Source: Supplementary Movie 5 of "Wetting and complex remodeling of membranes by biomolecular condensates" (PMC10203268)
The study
The authors mix giant unilamellar vesicles (cell-sized lipid bilayer sacs) with liquid-like droplets, or condensates, of the soybean storage protein glycinin, and study in vitro how the two interact. No living cells are involved.

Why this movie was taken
It is part of the tests of how membrane tension affects a vesicle-droplet pair. A glass micropipette (top) holds a DOPC vesicle with a glycinin condensate attached, in 100 mM NaCl. Suction through the pipette sets the membrane tension: more suction means higher tension. When the suction was changed during the movie is not stated. Single panel, fluorescence over a bright-field image: magenta is the membrane, labelled with a fluorescent lipid (ATTO 647N-DOPE in the methods); the pipette and the condensate (the dark-edged crescent at the lower side of the vesicle) are seen in bright field. Field of view 28.9 x 28.9 µm, scale bar 5 µm. No clock is printed and the frame interval is not given.

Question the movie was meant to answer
Does changing membrane tension affect the shape of the membrane, in particular where it touches the condensate, and if so how?

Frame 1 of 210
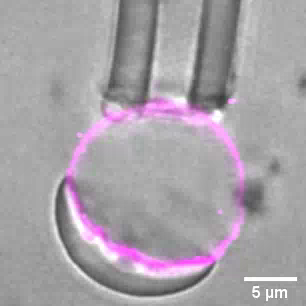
A DOPC vesicle about 16 µm wide is partially wetted by a glycinin condensate, a protein-rich liquid that adheres to the lower part of the bilayer and spreads there as a crescent. The bilayer bends at the edges of the contact, where the interfacial tension of the droplet pulls on it and is balanced by membrane tension and adhesion. A fluid bilayer bends easily but hardly stretches, so out-of-plane folds need excess area. Suction can draw that area into the pipette and raise the tension, so the experiment asks whether the contact zone keeps its shape when spare membrane is taken away.

For now the vesicle is probably under low tension: the labelled membrane only caps the pipette mouth, with no long tongue inside. The free bilayer is rounded and fairly smooth, whereas the membrane against the condensate is uneven, with small bumps toward the protein. The bright-field edge of the droplet is broken by the same bumps, so the unevenness is real and not only in the lipid label. This suggests that spare membrane is folded into the contact, where adhesion to glycinin could pay the bending cost. The contact also looks brighter, but that does not show extra lipid: the lipid signal is close to display saturation all round the vesicle, and the dark optical edge of the droplet strengthens the contrast here. One frame cannot show whether the bumps fluctuate or are fixed.

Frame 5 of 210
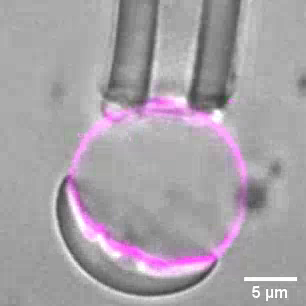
The vesicle-condensate pair stays close to mechanical balance over these frames. The membrane cap at the pipette mouth has not visibly advanced, both edges of the contact hold their place on the vesicle, and the glycinin crescent keeps its outline. Nothing here points to a step in suction large enough to draw in membrane.

The bumps along the contact are informative because they persist. The same knob facing the protein and the same small rounded pocket further along the contact can be followed from frame to frame with little change. Free thermal undulations of a slack bilayer would normally rearrange quickly, so these are more likely folds held in place, probably by adhesion to the glycinin and perhaps slowed by the viscous condensate. The unknown frame interval limits this argument: if the frames are very close together, slow fluctuations would also look fixed. Whether the folds store area that tension can pull out remains untested.

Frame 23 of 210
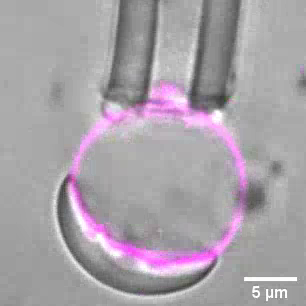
The vesicle has begun to yield to suction: from about frame 17 the bilayer bulges into the pipette as a dome, about 1.5 µm further than before. Suction has therefore probably been raised, and the tension with it, although a slow response to an earlier setting is possible. The body of the vesicle narrows slightly in the same few frames, so the dome is fed from the whole vesicle. A dome this small adds only about 1% to the membrane area, which smoothing of submicroscopic undulations in the free bilayer could supply without opening the folds.

The contact zone has only started to respond. The knob facing the glycinin persists, and the contact line is only about 5% less rough than before, so adhesion still seems to hold the folds. The lower contact edge has shifted about 0.2 µm toward the pipette as the vesicle is drawn up. Faint lipid streaks on the lumen side of the contact at frame 23 were absent one frame earlier, so they are probably an artefact and not a flattening membrane. The crescent keeps its overall shape, so the droplet has not been dewetted.

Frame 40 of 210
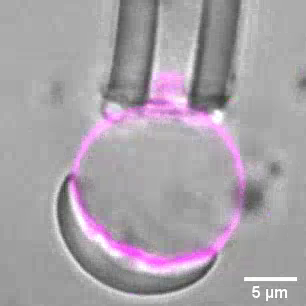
The vesicle keeps giving membrane to the pipette: the dome has grown into a short, blunt tongue, about 1 µm longer than at frame 23. Most of this comes in one step at about frames 28-32, after a few frames of slow creep, and the tongue then nearly stops. This adds roughly another 1% to the aspirated area. A sharp advance followed by near-standstill fits a rise in suction, after which the bilayer loses slack until its tension balances the new load.

The contact zone now responds in the same step. As the tongue jumps, the contact line becomes about 12% smoother within two or three frames, the knob facing the glycinin is lower and the membrane line there is less ragged, as expected if tension starts to outcompete whatever holds the folds. Smoothed undulations of the free bilayer could still provide most of the area. A broad bend toward the protein remains, and the free membrane just outside the lower contact edge has straightened.

The lower contact edge moves about 0.3 µm toward the pipette while the upper edge shifts by only about 0.1 µm. The vesicle itself narrows a little, so the droplet is being carried along with it and stays adhered. The crescent keeps its shape.

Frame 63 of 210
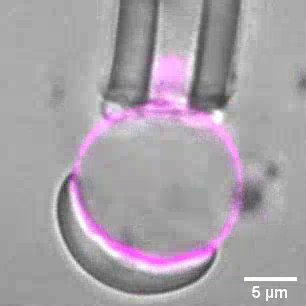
The vesicle gives up more membrane, and the folds at the glycinin contact flatten at the same time. The tongue lengthens by about 1.5 µm, mainly in two advances, around frames 41-44 and 57-61, with slow creep between. Stepwise increases in suction would produce this, each drawing out area until tension rebalances. The near-standstill at frame 40 was therefore a pause, not the end of the available membrane.

The bumps facing the condensate fade, leaving a contact line about one third smoother by frame 63, and the smoothing falls mainly in the same two advances. This strengthens the idea that the folds store area that tension can retrieve: pulling them flat costs adhesion, but higher tension makes keeping that area more costly. The free bilayer probably still contributes too.

A broad bend remains low in the contact. The contact edges move by less than 0.2 µm, so the droplet stays adhered while the interface smooths, and the vesicle body narrows slightly as its membrane is drawn away.

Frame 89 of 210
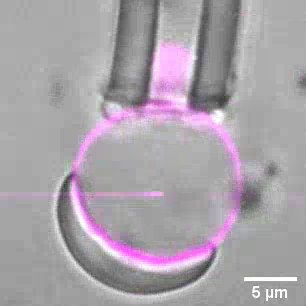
The vesicle is still yielding area under suction, but more slowly. Its tongue lengthens by about 1 µm, mostly between frames 70 and 76, then creeps forward a little. Probably suction rose again and the bilayer approached a new tension balance. Together, the advances since frame 17 would take very roughly 4-5% of the vesicle's area if its volume were constant, more than the 2-4% strain at which lipid bilayers elsewhere rupture (PMC8564416). Most of this area would then have been stored in undulations and folds. However, the vesicle has also narrowed by about 0.7-0.8 µm, several times more than the fluid drawn into the tongue explains. Either it has become deeper out of the focal plane or it has lost volume, and a lost volume would release area without any folds, so the stored amount is uncertain.

The glycinin contact smooths slightly further: the remaining small kinks soften and the angular low bend becomes rounder, as expected when tension flattens the last resolvable folds. Most of the visible flattening came before frame 63, so finer folds or the free bilayer may now supply more of the area. Both contact edges and the crescent hold, so adhesion survives the higher tension. The streak across the lumen is probably a scan artefact, not a membrane tether.

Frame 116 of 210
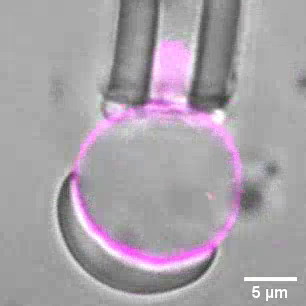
The vesicle is now close to a tension balance. Its tongue advances only about 0.3 µm, mostly by about frame 95, and then barely moves, so roughly 0.3% more area has been drawn in. The body of the vesicle also stops narrowing. A taut bilayer with its easily retrieved slack mostly spent would behave this way, because further area must come from very fine undulations or from slight stretching. Constant suction would also give a plateau, so the movie cannot yet say whether the reservoir is exhausted.

The glycinin contact does not visibly change: it stays smooth, no folds return, and the broad low bend persists. The unfolded state is therefore stable while tension is held. The remaining bend may reflect the balance of adhesion, droplet interfacial tension and membrane tension rather than stored area. Both contact edges and the crescent hold, with no sign of dewetting.

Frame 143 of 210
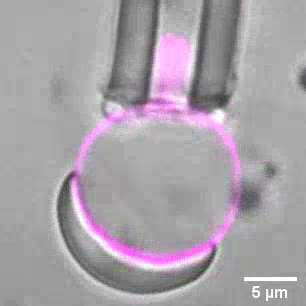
The vesicle still had area to give, so the plateau at frame 116 was another pause rather than an exhausted reservoir. Its tongue advances about 0.5 µm in small increments spread over the interval, about half of it by frame 126 and the rest by frame 143, while the body of the vesicle narrows a little more. This fits further modest rises in suction, with the bilayer giving up roughly 0.5% of its area as tension rebalances. The running total since frame 17 is now roughly 5-6% if volume is constant. That exceeds what bilayers in other experiments usually withstand by stretching, but the narrowing of the vesicle leaves open how much of it came from stored membrane.

The glycinin contact stays smooth, and its low bend becomes slightly rounder, closer to one continuous arc. Part of that bend was therefore probably still tension-sensitive, not purely a fixed balance of adhesion and interfacial tension, but the change is near the resolution limit. The crescent keeps its shape and the lower contact edge moves only about 0.2 µm toward the pipette, so higher tension reshapes the interface without detaching the droplet.

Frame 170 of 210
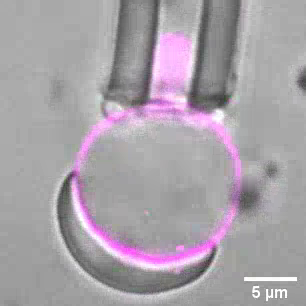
The vesicle is holding a tension balance. Its tongue shifts by only about 0.1 µm, roughly the measurement limit, and the vesicle neither shrinks nor slips further into the pipette. The bilayer is therefore intact under load, since a leak of lumen fluid would let it run up the pipette. Suction is probably steady. As the pause at frame 116 showed, a plateau alone does not prove that the stored area is used up.

The glycinin contact also keeps its smooth arc, with both edges and the crescent in place. No folds re-form while tension is held, as expected if tension now outweighs whatever favoured folding. Tiny bright specks beside the contact at frame 170 are probably noise or compression, not new buds. Only a release of suction could test whether the folding is reversible.

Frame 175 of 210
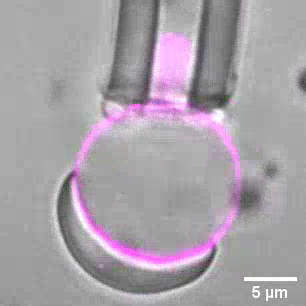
The vesicle-condensate pair stays in mechanical balance: the aspirated tongue does not measurably advance or retract, and the free bilayer keeps its curvature. The bilayer is therefore neither giving up more area nor leaking or slipping, and suction is probably unchanged.

The glycinin contact keeps its smooth arc, with both edges and the crescent in place, so nothing suggests refolding or dewetting under the held tension. The specks seen beside the contact at frame 170 are gone by frame 171, which supports reading them as noise rather than buds. A short streak outside the free bilayer at frame 174 and a bright patch at the pipette mouth at frame 175 each appear only briefly, too briefly to count as a tether or a membrane fold. This short hold adds no new test of whether stored area remains or whether folding is reversible.

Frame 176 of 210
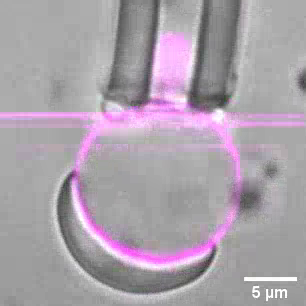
The vesicle-condensate pair stays in the same tension balance, with no mechanical event in this single-frame step. The aspirated tongue ends at the same height in the pipette, the free bilayer keeps its curvature, and the glycinin contact keeps its smooth arc and both edges. The bilayer has therefore neither ruptured nor measurably given up or recovered area, and suction has probably not changed.

The lipid-channel bands that cross the whole field just below the pipette mouth are almost certainly a scan or detector artefact: they run straight through empty solution on both sides, and the membrane above and below them stays in place. Tethers pulled from the vesicle, or lipid released by a burst, would not be expected to form such field-wide parallel lines while the vesicle kept its shape. The bands hide the shoulder of the vesicle, so small changes there cannot be judged. Whether the folds return when tension falls remains untested.

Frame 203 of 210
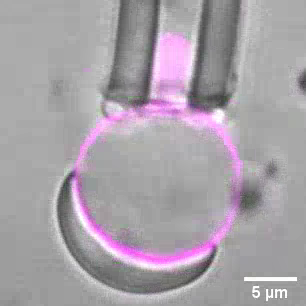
The vesicle-condensate pair holds its tension balance, with no mechanical event between frames 176 and 203. The tongue tip stays at the same height in the pipette within measurement error, so the bilayer neither yields nor recovers area, and suction is probably unchanged. The vesicle's shoulder, hidden at frame 176, is visible again as smooth, continuous membrane, which supports reading those bands as an artefact. Similar single-frame lines return at other heights at frames 189 and 199 without disturbing the bilayer.

The glycinin contact keeps its smooth arc and the sharp bend at each edge. With the tongue almost still since about frame 143, this is the longest hold in the movie so far. The smooth interface is therefore more likely a settled balance of tension, adhesion and droplet interfacial tension than a shape still slowly relaxing. The droplet stays adhered. Without a drop in suction, refolding remains untested.

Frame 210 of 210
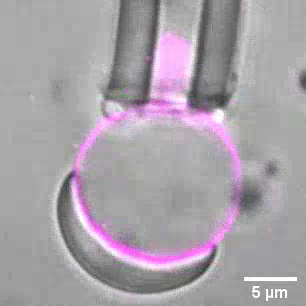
The vesicle-condensate pair ends the movie in the same tension balance. The aspirated tongue neither advances nor retracts beyond measurement error, the free bilayer stays intact, and the glycinin contact keeps its smooth arc and both edges. Isolated specks in the lumen or over the pipette wall come and go without disturbing the membrane, so they are probably noise.

Over the whole movie, membrane tension does appear to reshape the interface. The contact folds were stable before the bilayer entered the pipette, flattened mainly between frames 23 and 63 in the same steps in which the tongue advanced, and stayed flat during the long hold. The likely mechanism is that suction draws out membrane that adhesion to the glycinin had kept folded, while the droplet itself stays attached. The free bilayer also supplied part of the area: the vesicle narrowed by about 1 µm as the tongue grew. The movie cannot separate the shares, and suction was never visibly released, so reversibility is untested here.

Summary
A glycinin condensate, a protein-rich liquid, adheres to part of a DOPC vesicle, and the bilayer there bends under adhesion, interfacial tension and membrane tension. In frames 1-16 the contact membrane was bumpy, with persistent bumps facing the protein, so excess area was probably folded there. From about frame 17 the vesicle gave membrane to the pipette, probably as suction rose. The aspirated tongue advanced in steps at about frames 17-20, 28-32, 41-44, 57-61 and 70-76, and by smaller amounts at about 90-95 and 118-147. It changed little afterwards. It advanced about 6 µm in all, which would take roughly 5-7% of the vesicle's area if volume was constant. Lipid bilayers elsewhere rupture at 2-4% strain (PMC8564416), so stretching alone is unlikely. The contact bumps faded mainly between frames 23 and 63, in the same steps as the tongue. Afterwards the low bend rounded into a smooth arc that stayed stable. The vesicle stayed intact and the droplet attached.

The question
Yes: the movie partly answers it. The membrane at the condensate changes from a rough, folded line (frames 1-16) through a flatter one (frame 40) to a resolvably smooth one (frames 63-116), which persists through frame 210. Its small-scale roughness falls by more than half, step by step with the tongue, so higher tension probably pulls out area that adhesion had helped keep folded. Simple deflation of the vesicle could also lengthen the tongue, but it would leave more slack, not less, so the flattening favours a rise in tension. The free bilayer stays rounded and smooth, although the vesicle narrows by about 1 µm. The movie does not give suction values, so tension is inferred from the tongue and no threshold can be set. Suction is never visibly released, so reversibility is untested, and this is one vesicle without a condensate-free control.

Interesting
The first dome (frames 17-23) added about 1.5 µm of tongue while the contact line lost only about 5% of its roughness and the knob was still present. The free bilayer's undulations may yield first, with adhesion-held folds needing more tension. Confidence is moderate to low; calibrated suction steps on vesicles with and without condensate would test it.

The vesicle narrows from about 16.2 to 15.2 µm, in step with the tongue, whereas the fluid drawn into the tongue explains only about 0.2 µm. It may have been flattened and become deeper out of the focal plane as it tightened, or it may have lost volume. The second case would release enough area to feed the tongue without stored membrane, so the area budget is open. The narrowing is clear, its cause unknown; z-stacks before and after each suction step would separate these.

The lower contact edge moves about 1 µm toward the pipette, the upper edge about 0.4 µm, and the contact chord shortens by about 0.6-0.7 µm, mostly by frame 76. Tension may slightly change the wetting geometry as well as the folds, or the shift may simply follow the vesicle as it narrows. Confidence is low to moderate; three-dimensional contact angles measured during a suction increase and release would tell.

The contact looks brighter than the free bilayer throughout, but this should not be read as extra lipid. The display is nearly saturated, a dark optical edge lines the contact, and in a companion movie of the same system the dye signal on bare membrane varies about twofold with membrane orientation.

